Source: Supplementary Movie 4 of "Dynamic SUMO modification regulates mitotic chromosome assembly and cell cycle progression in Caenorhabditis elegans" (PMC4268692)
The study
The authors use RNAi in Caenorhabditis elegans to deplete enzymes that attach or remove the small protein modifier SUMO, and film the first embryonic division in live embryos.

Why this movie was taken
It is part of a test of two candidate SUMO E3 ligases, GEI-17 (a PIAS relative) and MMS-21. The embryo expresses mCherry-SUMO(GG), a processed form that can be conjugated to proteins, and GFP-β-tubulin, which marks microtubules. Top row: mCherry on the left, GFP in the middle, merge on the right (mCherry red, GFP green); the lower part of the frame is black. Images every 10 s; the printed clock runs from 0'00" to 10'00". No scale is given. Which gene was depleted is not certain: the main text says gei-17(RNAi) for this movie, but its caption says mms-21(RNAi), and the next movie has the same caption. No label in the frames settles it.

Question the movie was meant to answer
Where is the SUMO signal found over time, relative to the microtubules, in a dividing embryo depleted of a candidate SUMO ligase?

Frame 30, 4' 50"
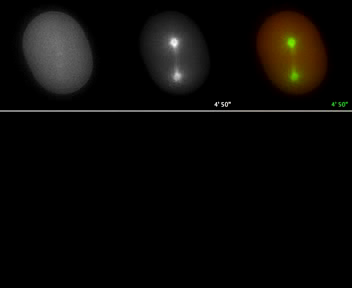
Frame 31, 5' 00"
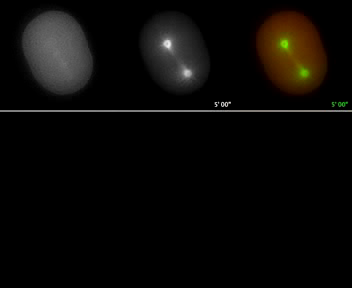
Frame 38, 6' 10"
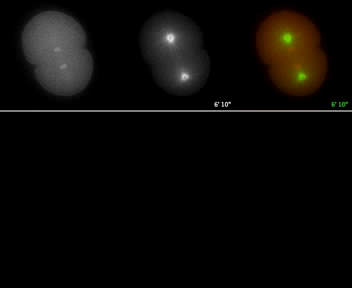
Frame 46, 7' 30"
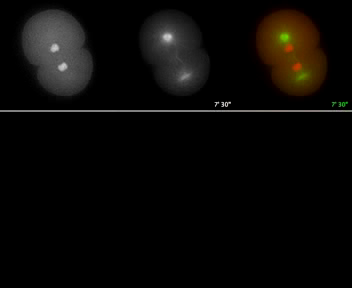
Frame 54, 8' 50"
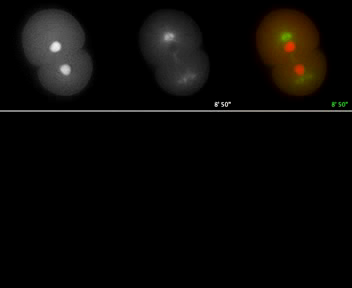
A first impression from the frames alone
SUMO gathers at the presumed chromosome sets in late anaphase although no metaphase or midzone enrichment was seen, and it rises in two phases. Seen: mCherry-SUMO shows no plate or midzone band before 5'00". From about 5'10" it forms two faint, flattened patches on the pole-to-pole line. These stay weak until roughly 6'10"-6'30", then brighten and round up quickly after about 7'00". A tubulin-free area at the anterior nucleus is first visible around 7'50". Inference: an early, slow chromatin-bound phase may come before a later import phase. If so, some SUMO loading at mitotic exit escapes the depletion, through the other E3, UBC-9 acting alone, lower SUMO protease activity, or residual enzyme. Alternatively, import starts before tubulin exclusion can be resolved around very small nuclei. The shape of the early patches favours chromatin, but there is no chromosome marker.

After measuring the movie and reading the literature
SUMO still returns to new nuclei without its ligase
In one worm embryo that lacks the usual SUMO coat on dividing chromosomes, SUMO still gathers on both daughter chromosome sets as nuclei re-form, weakly and then steeply; the same return is seen in all four comparison movies, including one depleted of the SUMO-attaching enzyme UBC-9, so most of it is probably ordinary nuclear return.

The deciding test, conjugatable against non-conjugatable SUMO through telophase, was not filmed. What follows is one embryo and two daughter sets.

SUMO normally coats metaphase chromosomes, is stripped in anaphase and returns as daughter nuclei form. In this movie the coat is missing: a plate detector finds only haze (0.03-0.05), against 0.85 in Movie 5. With the missing midzone signal this matches the gei-17 panel of Fig 3f, so the caption is probably wrong (inference).

The observation is real. Both sets show patches from about 4'50", beyond every null axis from 5'20", elongated at first, later round. A weak early part followed by a steep rise is supported: a logistic with an early constant term beats one without it. My earlier fits had missed this by starting too late. The steep part begins near 6'00", not 7'00". The same form is preferred in wild type and mms-21(RNAi), the two movies with a full rise, so it is not caused by the depletion.

The cause is untested. SUMO returns in 4 of 4 other movies. In the ubc-9(RNAi) movie, with the conjugating enzyme reduced by at least 80% and no plate, it still returns onto compact H2B masses, and Fig 3a shows this at 5:00. A flattened patch therefore does not show conjugation, and the steep rise is most simply nuclear return (about 75%).

Measurements against that reading: the ubc-9 return is later and weaker and its movie ends at onset. At frames 29-35 its chromosomes give 0.007, although injected signals of 0.02 would have been recovered. The early level runs from wild type and mms-21 (0.11-0.19), through this embryo (about 0.06), to ubc-9. That order fits some early conjugate on chromatin, either from residual GEI-17 or made without it. But ubc-9 chromosomes move more slowly, so the stages may not match, and contrast differs between movies. I put a GEI-17-independent pool at 20%. The tubulin hole cannot date import, since in Movie 5 it trails the SUMO rise by about 100 s.

The source states the return in wild type, exempts nuclei from the ubc-9 loss, and displays the two masses in gei-17(RNAi), without comment or time course. Its plots stop at 40 to 90 s of anaphase. In human cells a telophase SUMO conjugate is known. The finding is essentially in the source; only the weak early level, n=1, is a lead. The SUMO(GA) strains already exist and would settle it.

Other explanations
For the early weak part (4'50"-5'50"):
(a) Conjugate on chromatin made without GEI-17 (MMS-21 or UBC-9 alone), about 20%. For: ubc-9(RNAi) frames 29-35 give 0.007 (sem 0.003), and bumps of 0.02, 0.03 and 0.07 injected there are recovered as 0.025, 0.034 and 0.069, so even a signal scaled down about threefold should have been seen. Against: one embryo each, scaling is a guess, ubc-9 chromosomes segregate slowly so its early phase may just be delayed into frames 38-40.
(b) Residual GEI-17 conjugates after incomplete RNAi, about 25%. For: wild type carries 0.11-0.19 at this stage and intermediate levels fit partial loss. Against: no plate peak, where wild-type conjugation is strongest.
(c) Early import or retention in tiny nuclei, about 45%. For: ubc-9 shows chromosome-shaped patches. Against: the ubc-9 gap in (a).
(d) Lower protease activity, about 5%: nothing tests it.
(e) Clearing spindle haze (centre 0.185 at frame 22 to 0.058 at 33) sets the visible onset, about 5% as full cause; probably contributes.
Whole finding an artefact: below 2%.

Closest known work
PMC4268692 (opened; source) is nearest: same daughter-set SUMO shown in wild type, ubc-9, gei-17 and mms-21; left as new is only the kinetics and the weak early level in gei-17 (n=1). PMC8445599 (passages opened): SUMO-2 on RepoMan at late telophase in HeLa cells, ligase unknown (RanBP2 thought most probable); same idea of telophase SUMO conjugates, different organism, no live SUMO time course. PMC9700662 (opened): correction to other panels. Abstract openings only, not opened: PMC6138424, PMC6679583, PMC5222697, PMC9203017.

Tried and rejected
First kinetic fits from frame 33 suggested no early phase; withdrawn after fits from frame 27. Local-maximum tracking for onset: null maxima reach 12-16 grey levels, so not used. Tubulin exclusion as import clock: too late; in Movie 5 it comes about 100 s after the steep rise. Direct amplitude comparison with ubc-9: contrast differs, so injection was used instead. H2B-mask contrast alone in ubc-9 (0.04-0.08) includes haze. Fixed positions in a check were chosen from the same movie's kymograph, a mild bias; the maximised-null test is the stricter one. Six searches found no direct kinetics match.

